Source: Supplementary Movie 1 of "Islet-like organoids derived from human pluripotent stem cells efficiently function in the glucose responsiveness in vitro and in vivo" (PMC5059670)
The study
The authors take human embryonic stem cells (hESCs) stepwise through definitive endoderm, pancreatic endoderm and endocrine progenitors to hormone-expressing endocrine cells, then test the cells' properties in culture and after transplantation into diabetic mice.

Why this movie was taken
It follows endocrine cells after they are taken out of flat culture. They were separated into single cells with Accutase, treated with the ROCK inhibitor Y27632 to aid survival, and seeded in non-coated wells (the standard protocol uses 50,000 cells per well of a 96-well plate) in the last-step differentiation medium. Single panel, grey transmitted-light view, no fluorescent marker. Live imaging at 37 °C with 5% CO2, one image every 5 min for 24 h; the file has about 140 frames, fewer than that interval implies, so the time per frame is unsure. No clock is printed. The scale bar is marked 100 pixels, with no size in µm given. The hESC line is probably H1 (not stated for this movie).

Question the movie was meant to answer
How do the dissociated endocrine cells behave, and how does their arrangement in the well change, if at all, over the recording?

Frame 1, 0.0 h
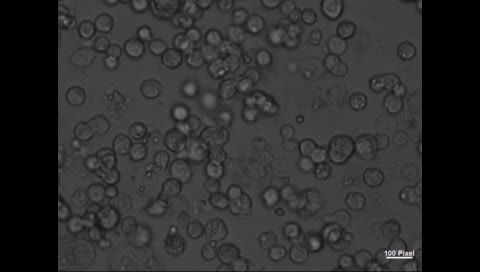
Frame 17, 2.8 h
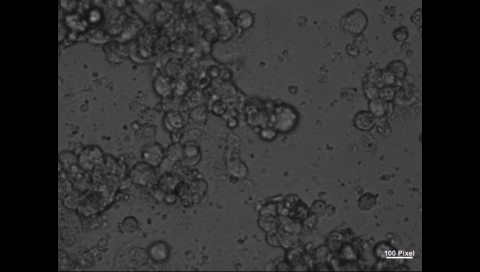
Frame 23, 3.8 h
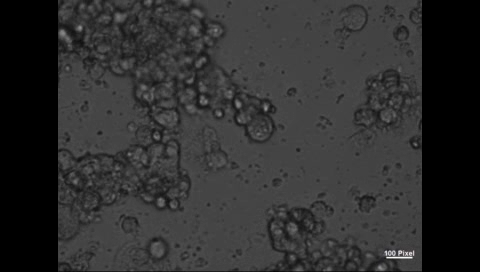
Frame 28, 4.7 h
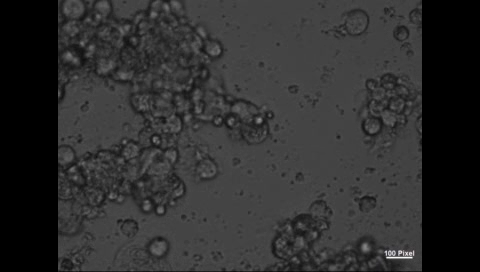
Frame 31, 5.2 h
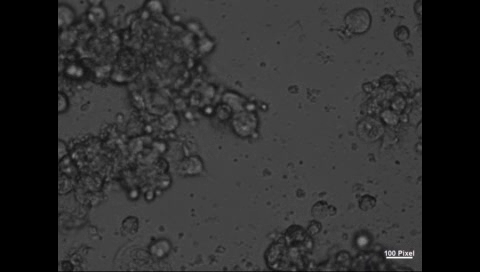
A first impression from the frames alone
Accutase-dissociated endocrine cells rebuild and compact a three-dimensional tissue although ROCK inhibitor was given. Seen: round singles and small clumps at 0.0 h become strands by about 1.2 h. The side arm is absorbed and the two left masses couple by about 8 h, and one convex body is present by 15-16 h. Known: ROCK drives much cortical myosin contraction, and Y27632 lowers tissue tension in other cell types. Inference: compaction here runs on junction spreading, on myosin activated by other kinases, or on fading inhibitor. Reassembly without matrix or forced aggregation implies that the adhesion machinery survives or is remade within hours, as in islet cell clustering.

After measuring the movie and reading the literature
Separated pancreatic cells clump together within hours
In one movie, separated human stem-cell-derived pancreatic cells regroup quickly and pull into a thicker, more convex mass, as the paper itself reports, but nothing shows what drives this or whether the ROCK inhibitor was still acting.

None of the tests that the ROCK claim needs exists in this record. There is no untreated or washed-out well, no myosin or cadherin blockade and no fixed-cell control, and the Methods do not say whether Y27632 was present during imaging: cells were 'treated' with it for viability, then kept in Step IV medium for a day. The contrast, compaction 'although ROCK inhibitor was given', is therefore untested.

What is seen is real but small in number: one movie and one field. Round, mostly separate cells form chains within the first few frames, then broad strands. One side arm is absorbed and two left-hand masses merge. The left mass becomes more convex, with solidity from about 0.75 to 0.94 by frame 61, and darker, suggesting thickening. A right-hand cluster behaves alike, from 0.70 to 0.89 between frames 11 and 29. So two of two measured masses become more convex, but both are cut by the frame edge. Marks on the well bottom stay still while clusters move in different directions, so drift is not the cause.

Several results go against a clean story. Convexity appears at about 10-11 h, not first at 15-16 h. It then fluctuates, and area rises again near the end, partly through debris at the edge. The mass stays knobbly, part of it leaves focus, and tissue leaves the frame, so area loss overstates compaction. Object counts rise rather than fall, because debris becomes separable. The clock is uncertain by a factor of two. Cell identity is also unmarked; insulin-positive cells are a minority in the paper's cluster sections.

The best reading is ordinary adhesion-driven reaggregation and coalescence. That adhesion machinery survives or is remade is a fair inference, consistent with E-cadherin staining in finished clusters, but not tested.

Published work removes much of the surprise. Human iPSCs aggregate within 24 h in 10 uM Y-27632, and form large spherical aggregates under continuous drug without detectable phospho-myosin. Against that, Y-27632 prevented clustering of iPSC-derived pancreatic progenitors in microwells and ROCK or myosin inhibition loosened ES-cell contacts, in attached cultures. A washout and blebbistatin experiment would be reasonable, but this movie favours neither outcome.

Spontaneous reassembly is the source paper's headline, with this movie as its illustration, a density series and finished clusters from a second hESC line and hiPSCs. I class the finding as in the source paper, with an untested mechanistic gloss.

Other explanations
The movie cannot rank 1-3; the figures are judgement.
1. Inhibitor absent, diluted or fading during imaging, so normal myosin contraction contributes: about 45%. For: Methods wording. Against: no washout is described.
2. Inhibitor active, with junction spreading/adhesion sufficient without ROCK: about 25%. For: PMC9687832. Against: Y-27632 prevented clustering of iPSC-derived pancreatic progenitors in microwells (PMC6985188) and ROCK or myosin II inhibition loosened ES-cell contacts (PMC2500174); both in attached cultures.
3. Inhibitor active, with other kinases driving myosin: about 15%. No evidence either way.
4. Passive gathering by sedimentation, convection or well curvature: probably aids first contacts (some cells above focus in frames 1-4), but under 10% as the whole cause, given arm absorption, divergent cluster movement and still substrate marks. No fixed-cell control exists.
5. Focus change and loss through the edge: inflates area loss, but does not explain gap closure or arm absorption; about 5% as the whole cause.

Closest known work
Nearest for the observation: PMC5059670 (source, opened): same cells, same movie, same claim of spontaneous clustering. Left as new: only rough shape measurements of one field.
Nearest for the ROCK point: PMC9687832 (opened): human iPSCs in 10 uM Y-27632 aggregate within 24 h; continuous drug gives larger spherical aggregates, promotes coalescence, pMLC not detected. Differs: pluripotent cells, V-bottom wells or stirred reactor, days. Left as new: endocrine-stage cells in static non-coated wells, but only if drug exposure were shown.
PMC6985188 (opened): ROCK inhibitor prevented actin reorganisation and clustering of iPSC-derived pancreatic progenitors in microwells; opposite result, attached cells, earlier stage.
PMC2500174 (opened): ROCK or myosin II inhibition disrupts ES-cell contacts; 10 uM insufficient for hES cells on Matrigel.
PMC6635387 (opened): human islet cells reaggregate in hanging drops over 3 d; no assembly time-lapse in the passages read.
PMC9846776 (opened, no match for ROCK terms; abstract): porcine islet cells reaggregate in microwells.
PMC6096633 (abstract only): centrifugally forced human pseudoislets.
PMC11673340 (opened): ROCK inhibitors and corneal fibroblast spheroids; different cells.

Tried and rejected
Two segmentations discarded: early threshold too loose, wrong background filling the whole field. Dense optical flow was irregular between frames and is not relied on. The right-cluster track failed after three steps. A search for an untruncated cluster failed: the right cluster touches the edge in all 14 frames. Object counts and whole-field perimeter ratio do not show clustering and are dominated by debris. Volume, cell number and compaction rate cannot be measured: truncation, no micrometre scale, uncertain clock. Searches for ROCK and spheroid or islet assembly gave no endocrine time-lapse with ROCK inhibition; they cover titles and abstracts only.

